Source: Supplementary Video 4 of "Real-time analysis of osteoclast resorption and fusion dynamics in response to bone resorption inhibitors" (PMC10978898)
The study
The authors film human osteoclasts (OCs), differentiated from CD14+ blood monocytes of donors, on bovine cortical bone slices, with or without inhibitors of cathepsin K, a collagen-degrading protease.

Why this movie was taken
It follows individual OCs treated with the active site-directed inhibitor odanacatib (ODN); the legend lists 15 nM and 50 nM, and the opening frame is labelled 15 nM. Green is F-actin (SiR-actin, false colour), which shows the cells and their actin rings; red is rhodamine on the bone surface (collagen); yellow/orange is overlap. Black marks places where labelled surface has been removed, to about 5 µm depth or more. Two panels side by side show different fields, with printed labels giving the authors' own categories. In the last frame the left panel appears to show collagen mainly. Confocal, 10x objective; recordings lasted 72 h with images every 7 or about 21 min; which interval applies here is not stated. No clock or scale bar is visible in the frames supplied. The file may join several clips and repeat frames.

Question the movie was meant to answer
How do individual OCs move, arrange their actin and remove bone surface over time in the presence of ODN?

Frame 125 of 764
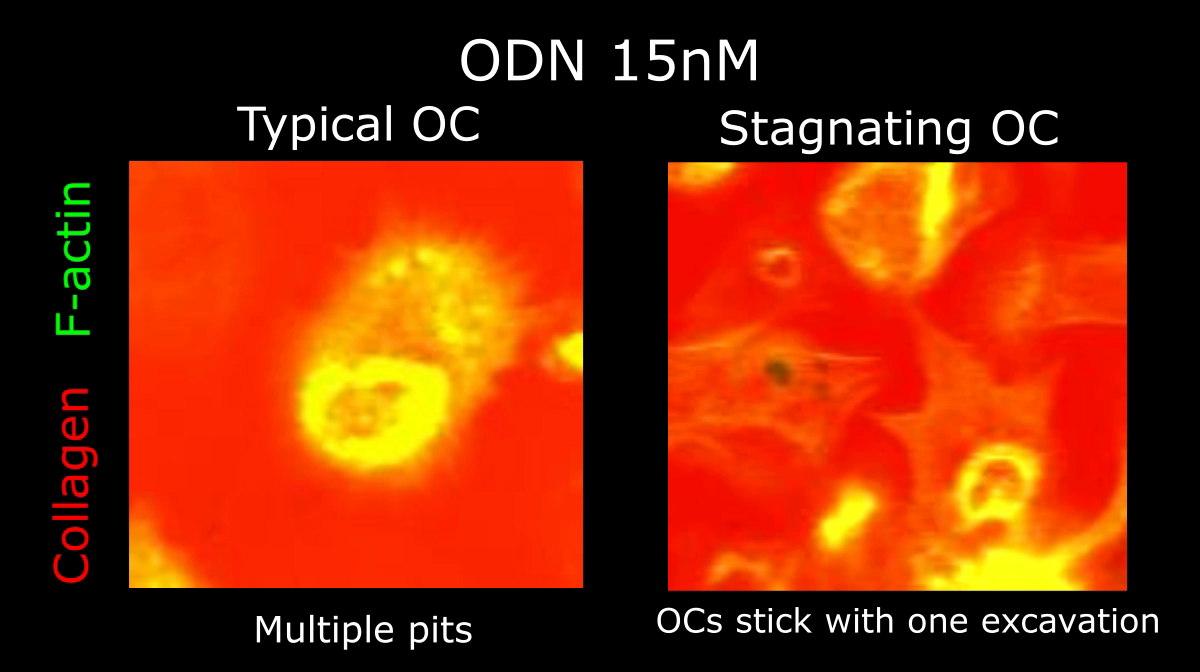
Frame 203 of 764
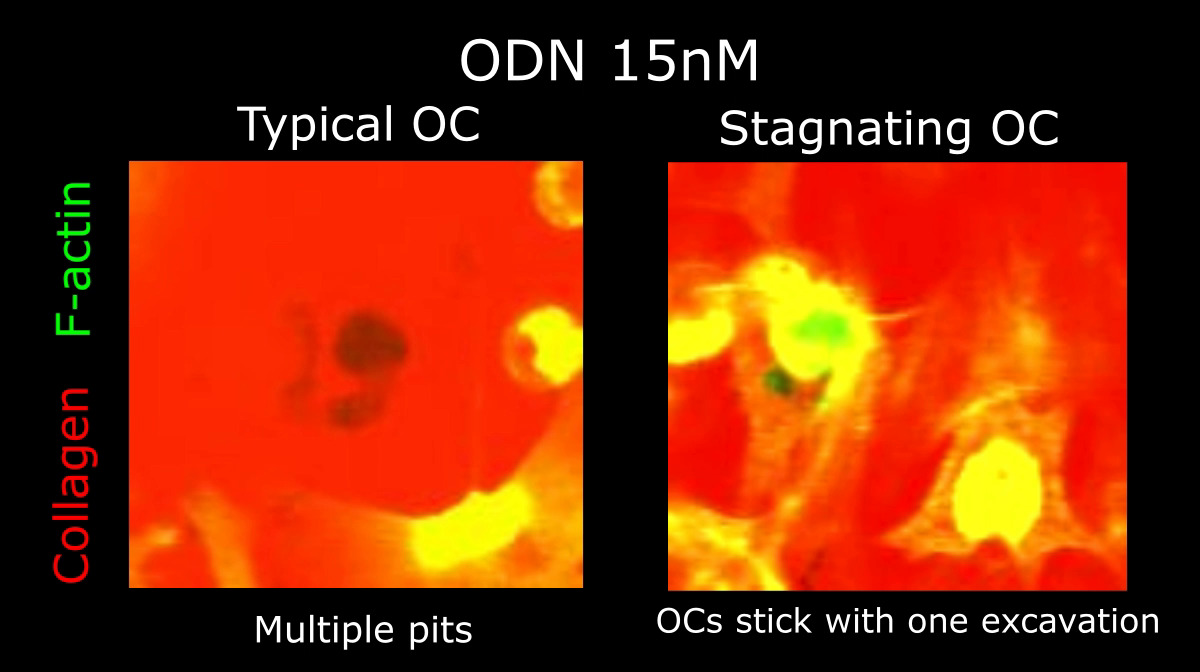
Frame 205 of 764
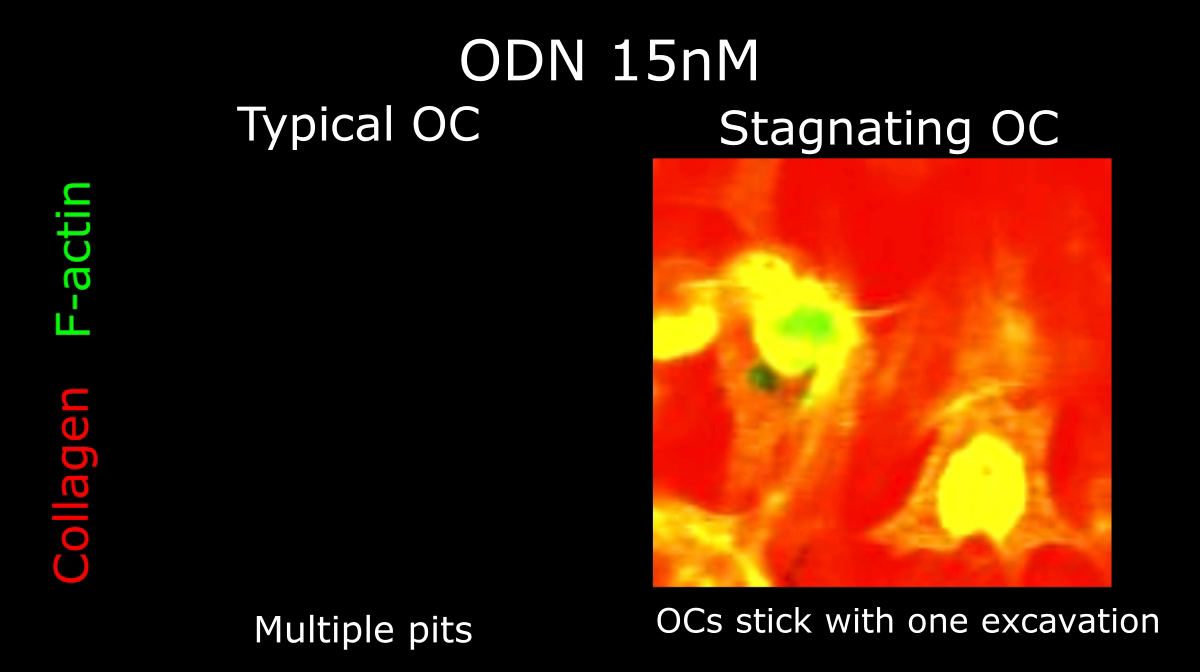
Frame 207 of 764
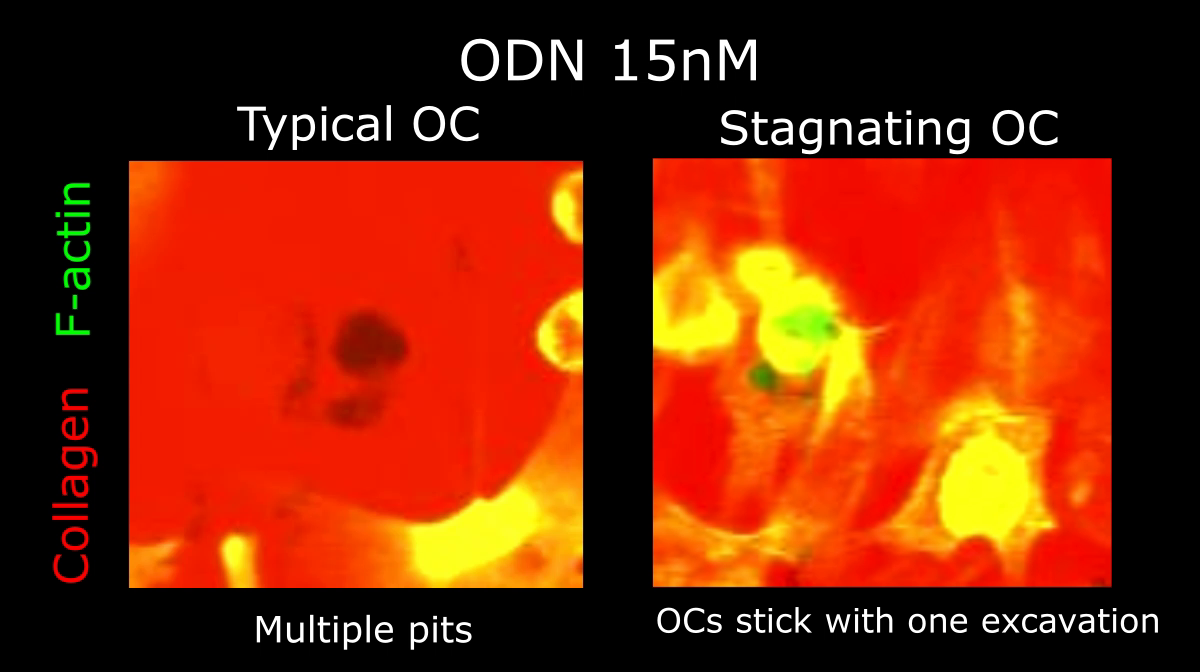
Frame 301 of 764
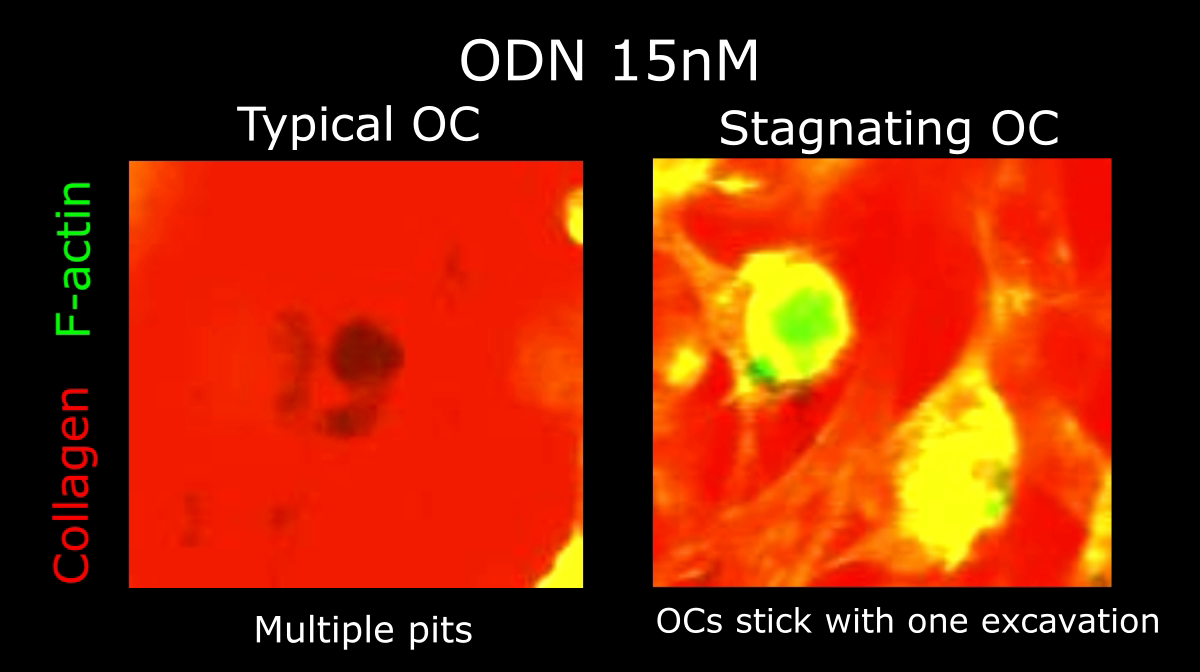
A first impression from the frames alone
Actin ring strength and visible collagen loss are uncoupled: a faint ring leaves a pit at once, a strong fixed ring shows none for a long time. Seen: one spread cell carries a faint actin ring at 116, and by 125 a dark spot sits where the ring's hole was. The second cell has a bright ring at 95-137 and a solid actin disc at 158-220 in one place. Collagen loss there is only hinted at around 241-301 and is clear by 366-393. By eye, allowing for the small panel shift at 205, that late pit lies at the original ring site, so it is less a new pit at the cell's edge than the old ring site left behind as the body extended away. Inference: strong sealing may come long before net collagen removal, for example if acid works first and limited cathepsin K delays collagen loss, and this lag may differ between cells under the same dose. Main alternative: saturated actin hides a pit that formed early.

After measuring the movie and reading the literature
Bright actin rings can hide bone loss
In one film of drug-treated bone-eating cells, one faint actin ring left a pit soon after it formed while one bright fixed ring showed none for many hours, but part of that delay cannot be trusted because the pit signal under bright cells appears and disappears, and an untreated cell shows the same late-pit look.

What the claim most needs cannot be tested here: raw collagen stacks to date the late pit, an acid or mineral readout for the proposed cause, and lags from many cells. I have three events in one field.

Osteoclasts seal a patch of bone with an actin ring, acidify it to dissolve mineral, then digest collagen. The reader compared two cells under 15 nM odanacatib and proposed that ring strength and collagen loss are uncoupled.

The sequence is there. In the spread cell one faint ring forms at 111-113 and red falls at its site from 119. In the second cell one brighter ring stays put from about 77-87, with no red loss detected before about 229-241 and none clear before about 327-351. The late pit lies inside the old ring outline after correcting the panel shift, as the reader judged. But a third event, a bright ring over the first cell, is followed by loss within about 20 file frames, so 1 of 2 bright rings was not slow.

The length of the delay is insecure. Over the future pit, green is mostly unclipped until about 150 while red stays at background, so about 65-70 file frames without gross loss were really seen. Another pit stayed visible when a bright ring crossed it. Later, visible loss at the late pit comes and goes: 58% of its area at about 329, none at 341, 74% at 353, 6% at 401, all at 491. Collagen does not grow back, so red under this cell is not a faithful measure. Clipped green does not predict the reversals, and measured bleed-through was small; their cause is unknown.

In 1 untreated cell (Video 2) the later pit area reads full red under bright actin, then 85% turns dark by 136 as the cell slides off. A hidden pit is the simplest reading, not proven; it shows the late-pit look is not special to odanacatib.

Against quickness in the first cell, an actin focus sat near its pit site long before. Published stamps suggest about 1 h against at least about 7 h, an inferred scale that fits the frame counts only roughly.

The source paper already states, naming this movie, that such cells keep their actin signal with no major rhodamine removal despite a permanent sealing zone, and attributes slow pits to demineralised collagen. I could not open the Fig S4 panels. What is left as new is a several-fold lag difference between single events; acid-before-collagen remains untested.

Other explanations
1. Masking explains the whole lag. Against: mostly unclipped green and no loss in the future pit mask until about 150. For: reversals and the Video 2 cell. About 18%.
2. Acid first, collagen later, with lag stretched by limited cathepsin K. Consistent with the early unmasked interval and the authors' demineralised-collagen model. No acid or mineral readout, and an untreated cell gives the same late-pit look. Untested; as the main cause about 10%.
3. The early bright ring is not yet a working sealing zone; it keeps brightening. Plausible, untested.
4. The quick pit was prepared by the earlier actin focus nearby, so its lag is understated. Plausible contributor, about 25%.
5. New pit at the cell edge outside the ring: not supported.
6. Splice artefact: the second clip is shifted and slower; this changes lag values, not the order of events.

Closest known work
NEAREST, opened: PMC10978898 (the source). Same field; already reports a persistent sealing zone without major rhodamine removal. Left as new: only the difference in visible lag between two events in one field, n=1 each.
PMC5482982 (opened, passages): same assay without inhibitor; pit develops under an actin ring with collagen cleared over about 12 h; complete rhodamine loss means at least about 4.9 µm depth, so full darkness is a late readout; frames 7.0 or 20.8 min apart. Differs: no odanacatib, no ring-brightness comparison in the passages read.
PMC7460581 (opened, passages): odanacatib shifts cells to pits; cathepsin K-poor pit cells leave demineralised collagen. Differs: no ring-to-loss lag in the passages read.
PMC4665108, PMC12266958, PMC6443987 (openings only): related, not the same test.

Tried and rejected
Full long lag at face value: rejected, visible loss reverses at the same pit. Green clipping as sole cause of the reversals: not supported (weak correlations; loss under clipped green). Bleed-through large enough to hide a pit: not shown, about 20-25 levels at one pit. Edge pit outside the ring: not supported. 'Strong rings are slow' as a rule: rejected by 1 of 2 bright-ring events in this field. Specific to odanacatib: not supported, similar look in 1 untreated cell. First tracing script ran out of memory; rerun in a check. Not run, no calls left: tracing Video 1 and 3 events by measurement, Fig S4 panels.

